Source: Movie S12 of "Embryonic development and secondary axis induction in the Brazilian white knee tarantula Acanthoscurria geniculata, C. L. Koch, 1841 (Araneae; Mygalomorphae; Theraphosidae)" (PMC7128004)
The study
The author describes development of Acanthoscurria geniculata from fixed and live embryos, and tests by tissue grafting and bead insertion what the cumulus, a migrating group of cells in the early spider germ-disc, does.

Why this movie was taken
It follows one grafted embryo. A cumulus cut from a stage 5 donor was placed between the vitelline membrane and germ-disc of a mid stage 5 acceptor, opposite the acceptor's own, already migrating cumulus. In the first frame the graft is labelled at the top and the endogenous cumulus lower down. The embryo is under oil, at about 25 °C. It is first filmed live in bright field, with a printed clock in hours starting at 0 h; a transmitted-light image was taken after 70 h. L1-L4 mark walking legs. Posterior is in the centre of the live view. The end shows the same embryo fixed at stage 12, in lateral and ventral views, stained with the nuclear dye Sytox green (shown cyan). Frame interval and scale are not stated.

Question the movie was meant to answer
What happens to the grafted and endogenous cumulus, and how does the embryo develop after the graft?

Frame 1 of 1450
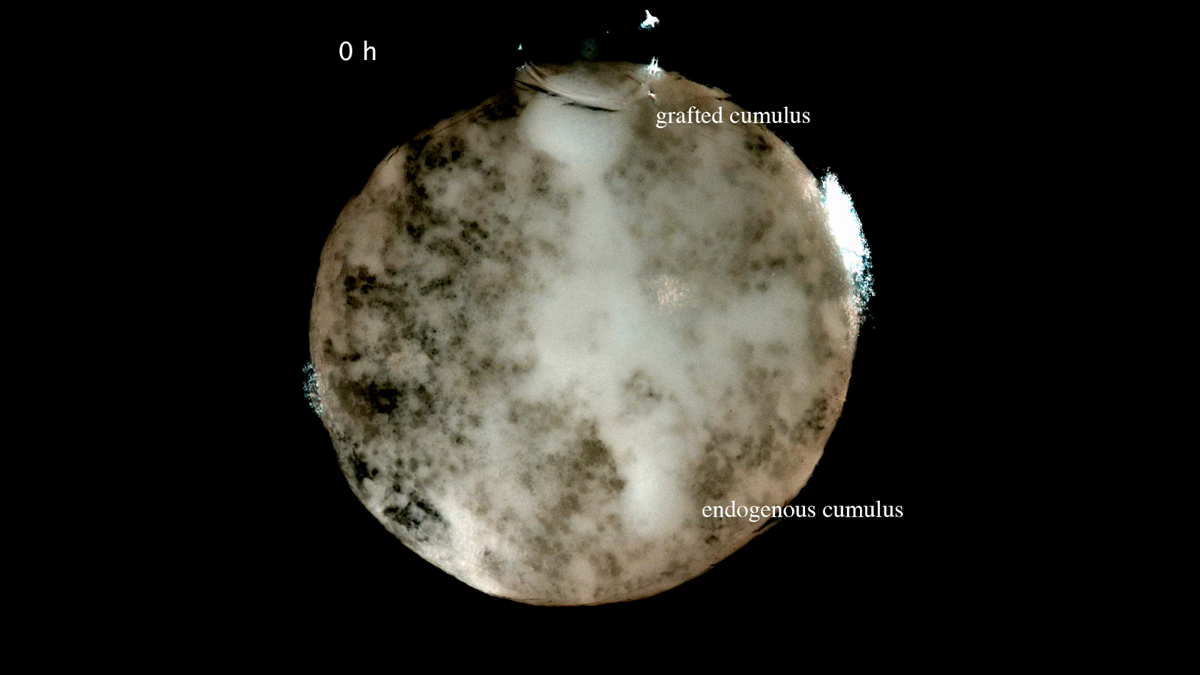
This is a tarantula germ-disc, a cell sheet on a yolk-filled egg, in which a migrating cell cluster, the cumulus, helps set the body axes. The disc's centre becomes posterior. In other spiders, cumulus cells beneath the surface epithelium move from the centre toward the rim and secrete the BMP ligand Dpp. The overlying ectoderm responds by phosphorylating Mad, and the disc opens there into the dorsal field; ventral tissue forms on the opposite side, where the BMP antagonist Sog is important. One migrating source thus turns a radially symmetrical disc into a bilateral one.

The graft tests whether a second cumulus is sufficient to do this again. If it signals, the acceptor should receive dorsalising input from two opposite sides, perhaps opening twice and dividing the germ band into two axes; if it is inert, one axis should form.

At 0 h the endogenous cumulus has already left the centre, as a pale, dense cell mass well toward the periphery. The donor cumulus sits at the opposite edge under a locally distorted vitelline membrane, so it is still a separate clump. Pale patches between them are probably cell-rich or yolk-poor areas, as no label distinguishes them. Neither a dorsal field nor segments are visible yet.

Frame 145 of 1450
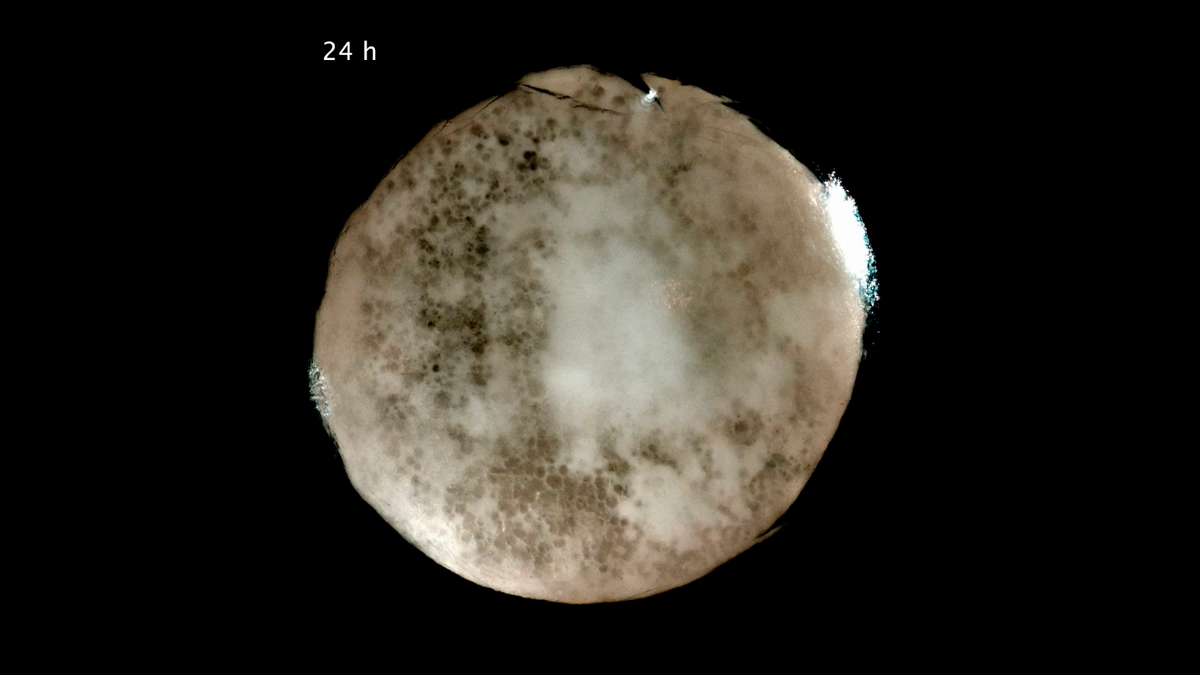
The disc seems to be opening over the endogenous cumulus and, later and less clearly, near the graft. By 1 h the host cumulus is a compact mass slightly farther out. From 7 h, large yolk spherules come into sharp view around it, and by 13–18 h the cumulus has lost its outline, leaving a broad pale patch. Probably the overlying epithelium is thinning into dorsal field while the cumulus cells disperse, as in other spiders after signalling at the rim.

The donor clump has flattened by 7 h and is no longer distinct at 13 h, so it may have integrated or spread; dying is not excluded. Yolk then shows beside the graft site, and the pale bridge from there to the centre breaks up. By 24 h the dense central territory has clearer edges with yolk exposed toward both ends. That fits dorsalising input from two sides, but local yolk rearrangement could contribute, and no segments yet show a second axis.

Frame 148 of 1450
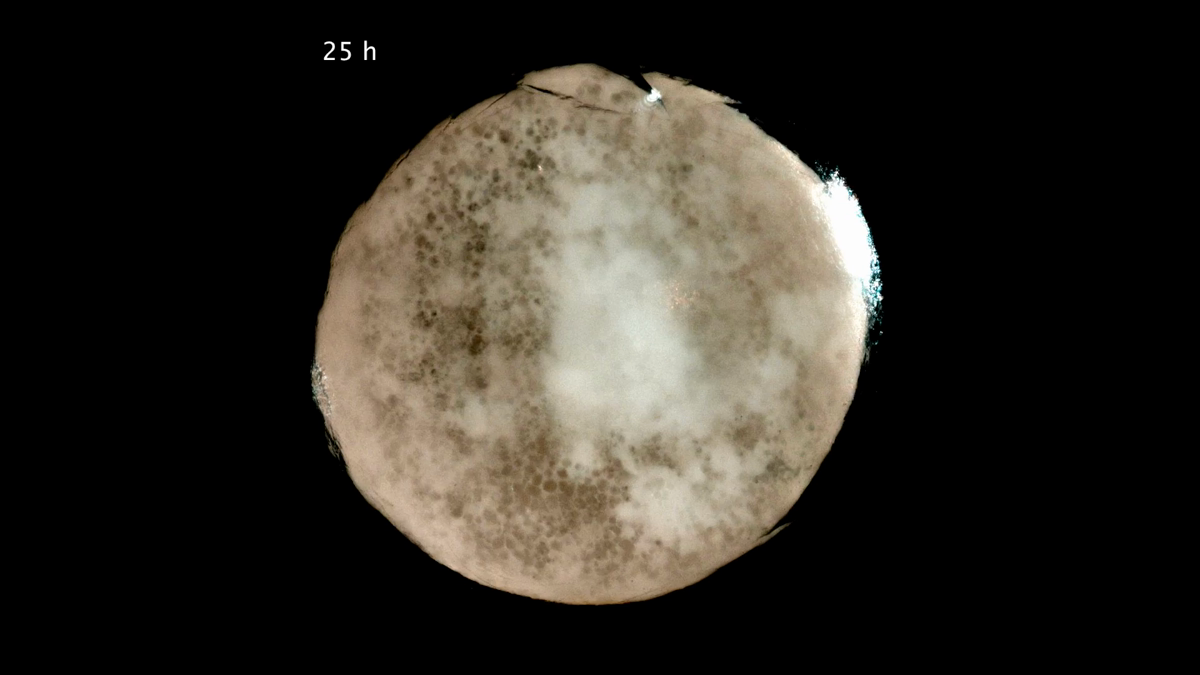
The embryo's layout barely changes in this hour. The dense central territory, probably the cell-rich posterior part of the germ-disc, keeps its outline and still extends toward the graft side. Neither cumulus has reappeared as a compact mass, and no segment borders or limb buds have formed. Yolk spherules shift slightly and some dark clusters along one flank look lighter and looser, but the whole view brightens abruptly by about 13% at this point, which is enough to explain that. The cell sheet is evidently reorganising over many hours, as expected if cells must respond to signals, change fate and rearrange.

The earlier reading of openings at both ends needs more caution: yolk is just as plain along that flank, away from either cumulus, and pale patches still lie between the graft site and the centre. Exposed yolk alone therefore does not mark dorsal field, and whether the graft has induced a second one remains open.

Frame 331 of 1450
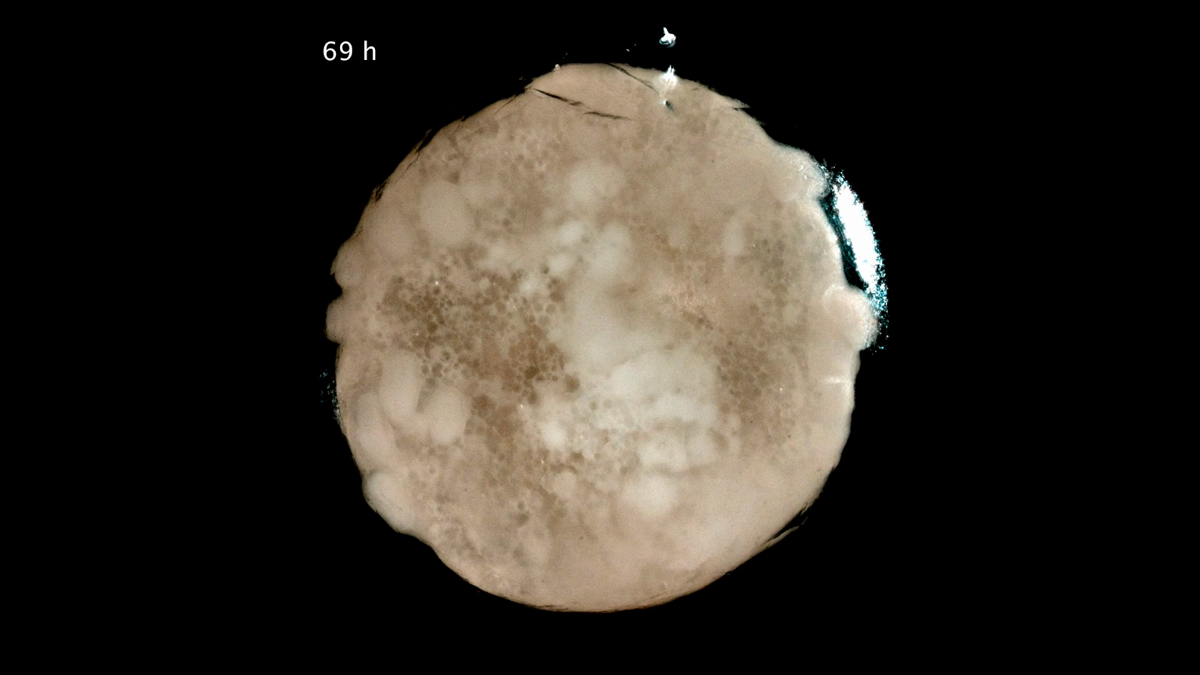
The embryo has moved from patterning to building appendages, and the layout now favours two body axes. On the flank between the two cumulus sites, pale oval limb buds appear by about 32 h nearer the host cumulus, sharpen by 39 h, and are matched by 46 h by a second row nearer the graft. Both rows round up and bulge through 69 h, probably by local proliferation beneath ectoderm. Exposed yolk lies between them, so this looks like one germ band with left and right limbs either side of a ventral midline. That corrects the earlier puzzle: yolk on this flank is probably ventral, not dorsal field.

The opposite flank also grows bulges at its edge, which suggests a second germ band, though its paired rows are less clear. Smooth tissue gradually veils the yolk at both cumulus ends, consistent with two dorsal fields. From 54 h the shared central mass breaks into blocks, probably posterior segments. Which legs these are cannot yet be told.

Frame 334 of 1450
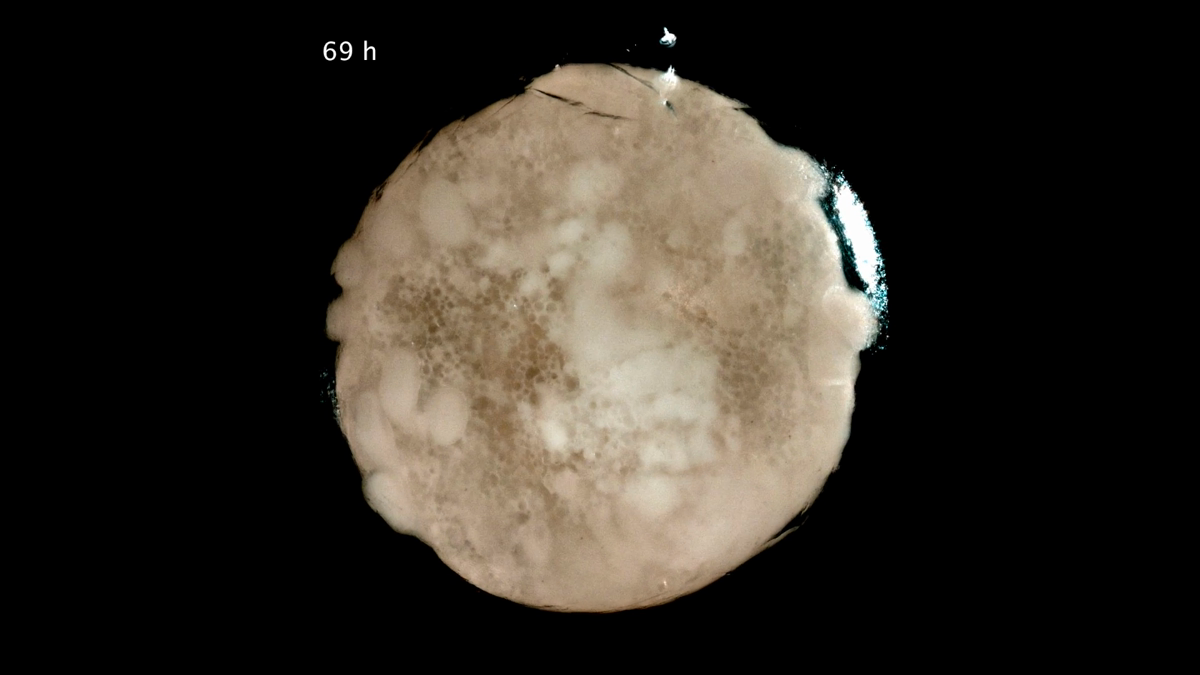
The embryo's body plan does not visibly change within this hour. The limb buds on the better-resolved flank keep their number, spacing and size, the opposite flank still carries its rounded bulges at the edge, and the shared central mass remains divided into the same pale blocks. Limb growth is therefore slow on this timescale, as expected if buds enlarge through many rounds of cell division and rearrangement.

The yolk is less still: individual spherules shift slightly and some sharpen or fade while the tissue around them stays put. Small movements of the embryo or yolk beneath the cell sheet could do this, though the softer bud and block outlines suggest that focus contributes. Fine changes in yolk texture are thus a poor guide to cell fate, whereas the persistent buds are firmer evidence of patterning. The case for a second germ band is neither strengthened nor weakened, because paired limb rows on the opposite flank are still not clearly resolved.

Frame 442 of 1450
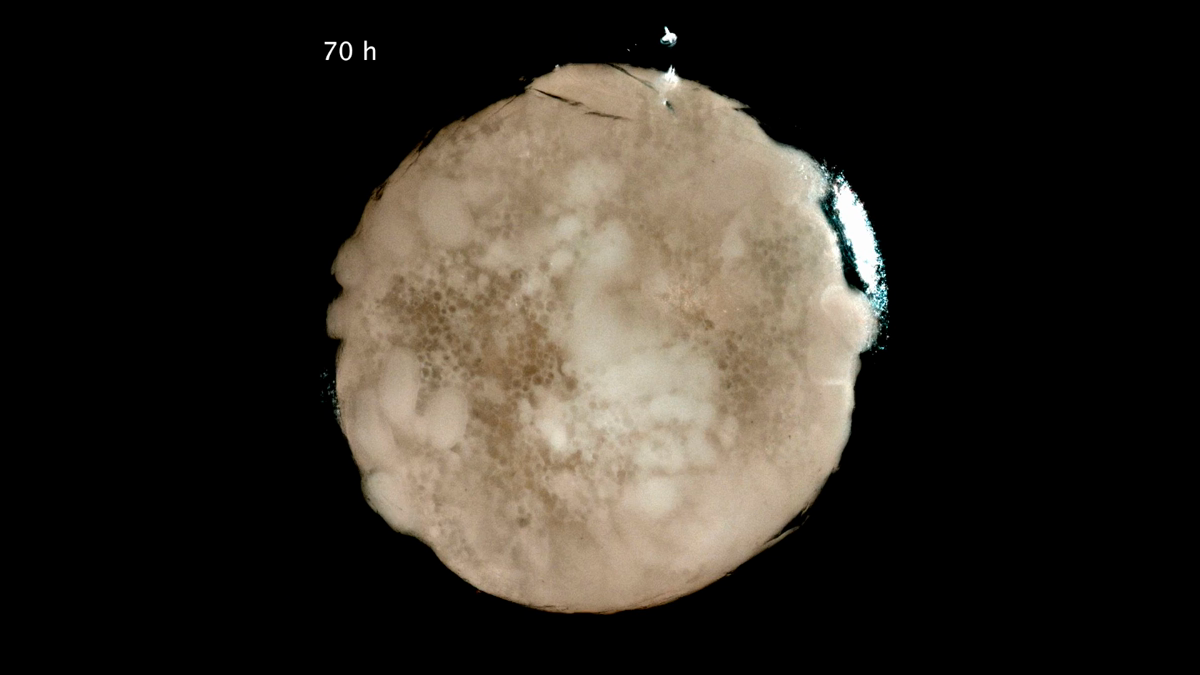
The embryo has built two germ bands around a shared posterior, and this is now well supported, although it grows little between 69 and 70 h. Light passing through the egg makes the cell-packed limb buds dense against translucent yolk. Walking legs are labelled in two rows on each flank: L1-L4 in both rows on the better-resolved side, and L3 and L4 in both rows on the other. This settles my earlier doubt about paired limbs on the opposite flank. Its L1 and L2 are probably hidden around the curve of the egg.

L4 lies nearest the common centre in the complete rows, so segment identity was set in the normal order. Yolk between each pair of rows fits two ventral midlines, with dorsal tissue at the host and graft sides. The grafted cumulus probably supplied a second dorsalising signal that split the ventral territory. Without a lineage label or a signalling readout, the movie cannot show whether donor cells contributed or which molecule acted.

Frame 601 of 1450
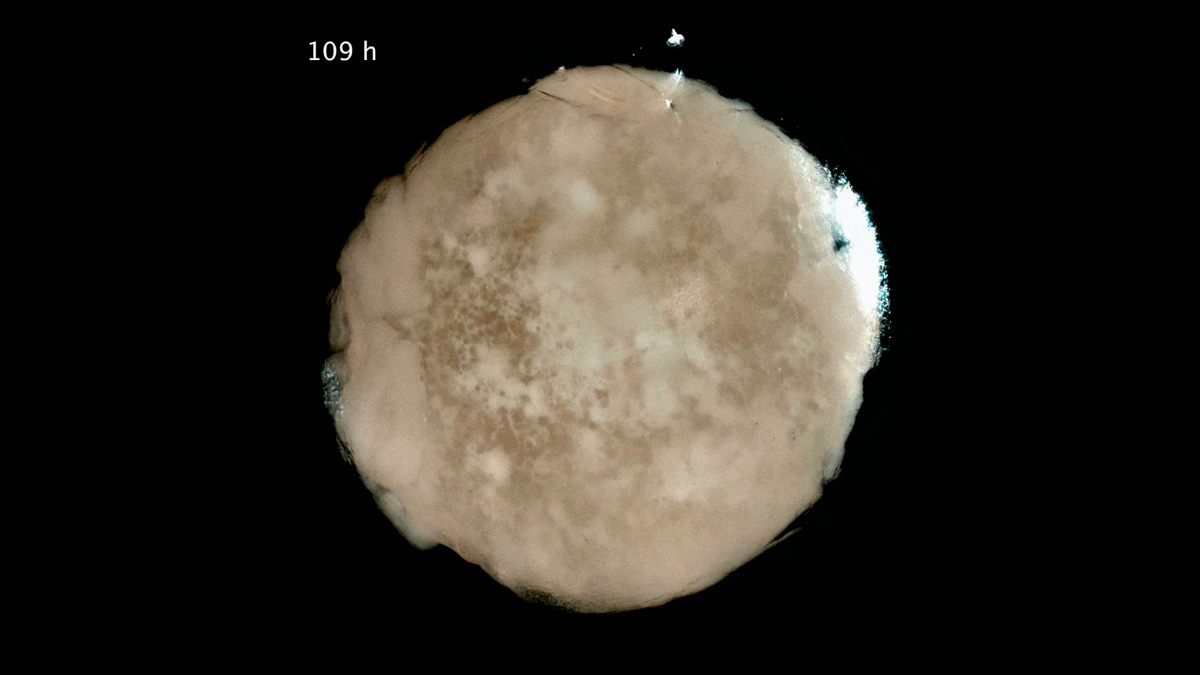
The embryo is turning its limb buds into legs, which supports two working germ bands. On the better-resolved flank the short oval buds become long parallel cylinders, with much of the change in L3 and L4 between 70 and 83 h. Legs from the two facing rows extend toward each other over the yolk until, by about 102–109 h, only a narrow seam separates them. This fits outgrowth toward a shared ventral midline, probably driven by cell division and rearrangement along each leg. L4 also ends farther from the common centre, perhaps because the germ band is shortening or shifting.

The opposite flank shows smooth, elongated lobes too, less clearly, so growth is not confined to one axis. Meanwhile the shared posterior mass loses its block pattern and yolk shows through it in patches. Its cells may be spreading sideways or the tissue may be disorganised where two axes join. Softer focus late on contributes to the blurred leg borders.

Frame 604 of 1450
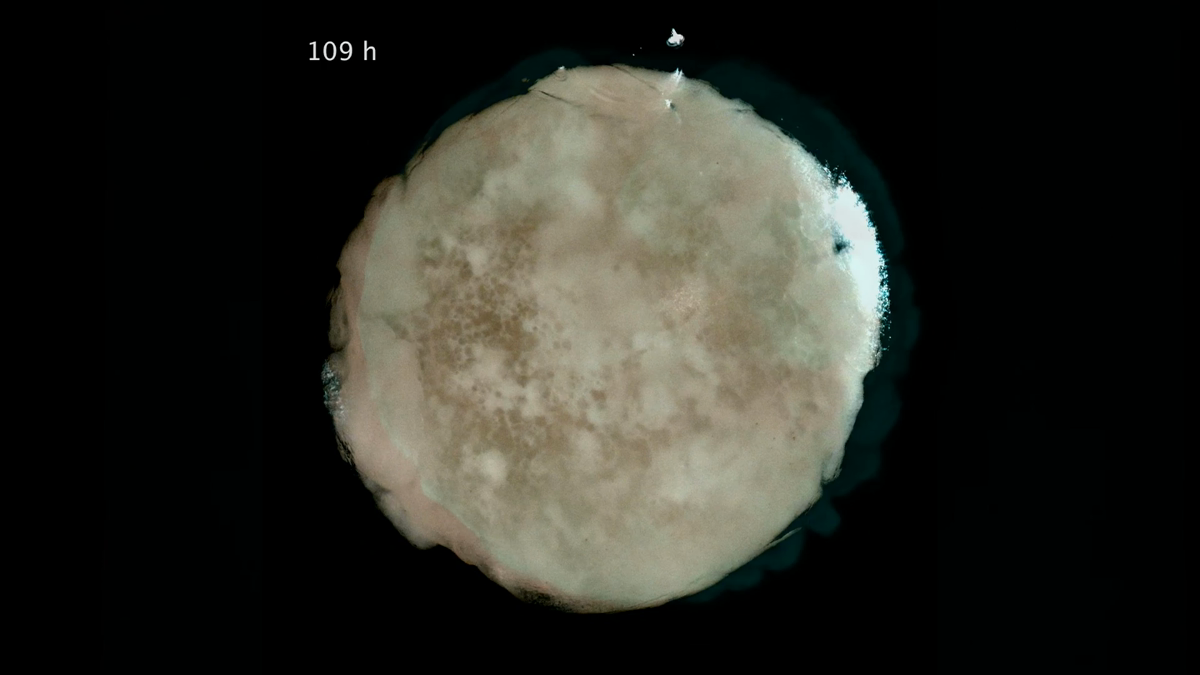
The living embryo does not change here: its yolk pattern and pale tissue patches stay in place and the clock remains at 109 h. The movie is dissolving into the fixed, Sytox-stained view of the same embryo, so the new faint outline and the contour crossing the old flank are two superimposed images, not tissue spreading or a new fold.

What is coming into view is a different kind of evidence. In bright field, yolk and scattered light obscured the late embryo. Sytox binds DNA, so the signal will instead show where nuclei are dense, as in limbs and nervous tissue, while yolk should stay comparatively dim. Rounded lobes already project beyond the live outline along one side; they are probably appendages or segment edges, but too faint to identify. The stain marks nuclei whatever their origin, so it can test whether two sets of body structures formed, but not whether the donor cumulus cells contributed to them.

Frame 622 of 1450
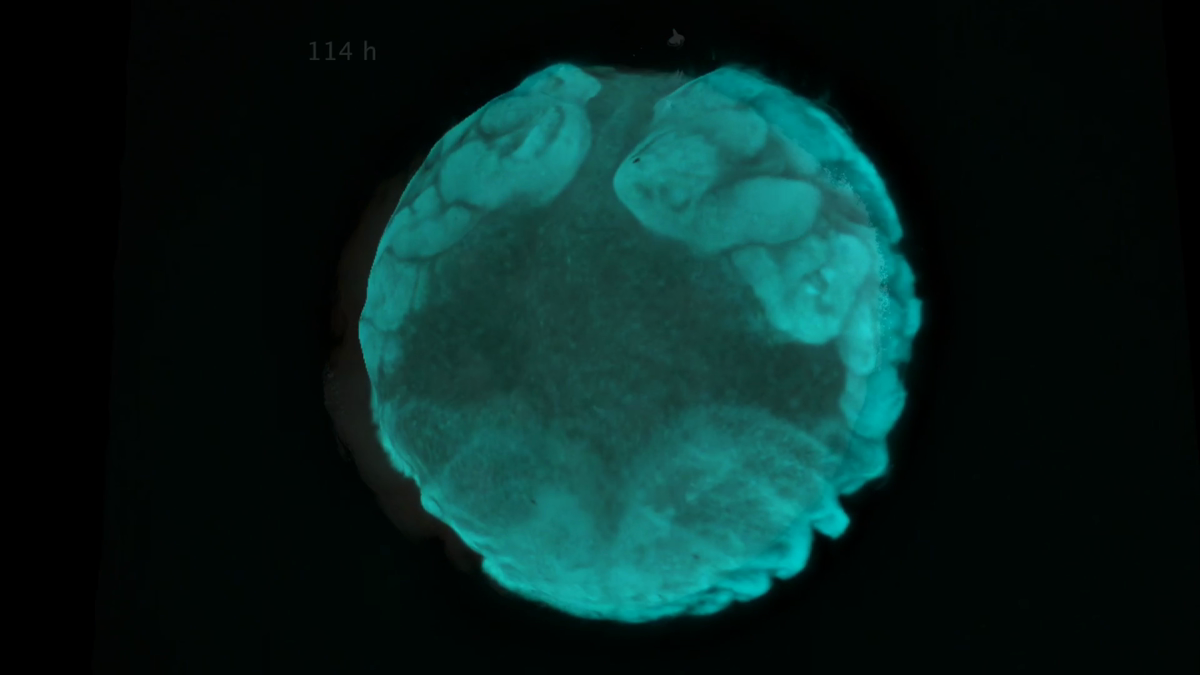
The embryo, now seen fixed at stage 12, carries two sets of nucleus-dense body structures, strengthening the case that the germ-disc was split into two axes. This is a dissolve, not growth: the clock runs from 109 to 114 h, but the fading live tissue shows no clear rearrangement.

In what is probably the lateral view, Sytox picks out two large grooved lobes facing each other across a gap, each followed by a chain of rounded, limb-like lobes down its own flank. The grooved lobes are probably the two heads, their furrows perhaps marking folding brain tissue. Between the flanks, weak, speckled Sytox fits yolk under sparse cells, probably a shared dorsal area. Toward the opposite end, two faintly striped fans of nuclei meet at a notch, probably dorsal opisthosomal tissue of both axes converging on the common posterior. Small projections along one edge may be opisthosomal segments or limb buds. Whether each axis is complete needs the other view.

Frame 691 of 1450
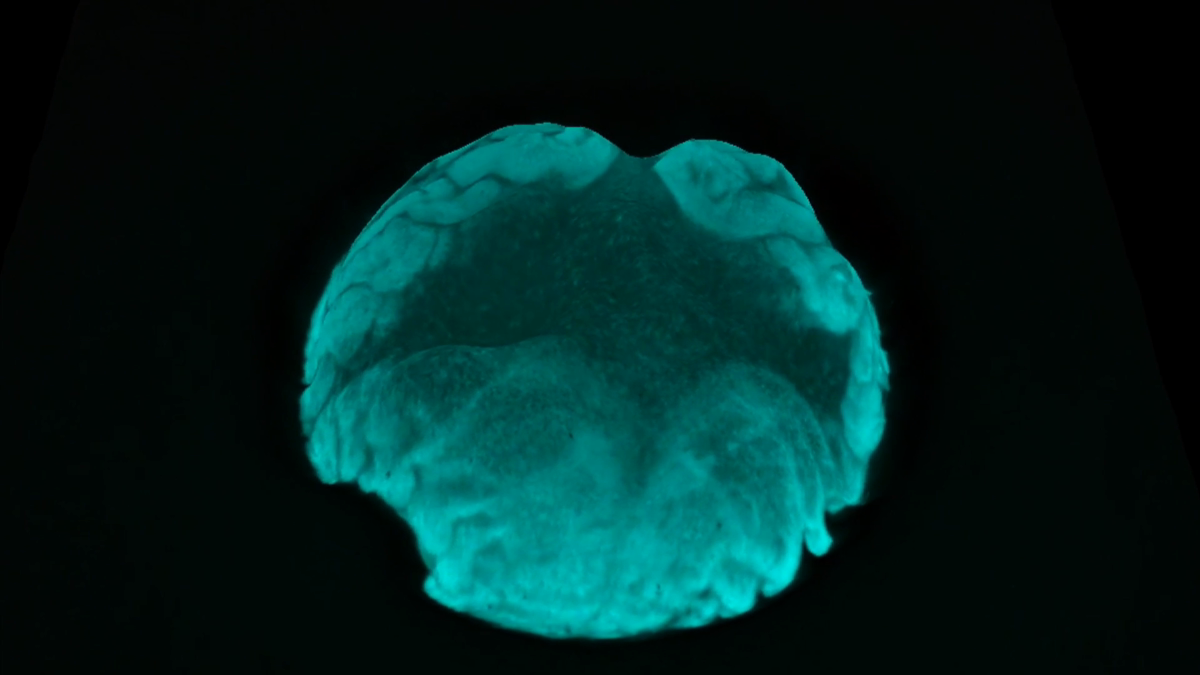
The embryo is fixed, so nothing develops here. It is being turned as a stained volume, and the smooth foreshortening of the heads and loss of lobes behind the outer flank are changes of view, not retraction.

The turn brings the posterior forward and supports a doubled trunk. Two rounded domes of nuclei, separated by a notch, now stand out against the sparsely nucleated yolk, each with faint nested bands. They are probably the facing opisthosomal halves of the two axes, with the bands marking segments. Tissue is continuous below the notch, as expected if the axes share a posterior. Short projections now line both outer edges, fitting segment edges or limb buds on each axis. Each head still leads into its own flank of limb-like lobes.

The yolk-rich area between the axes is probably one shared dorsal field, though nothing shows whether the host or grafted cumulus lay there. The ventral midlines remain out of view.

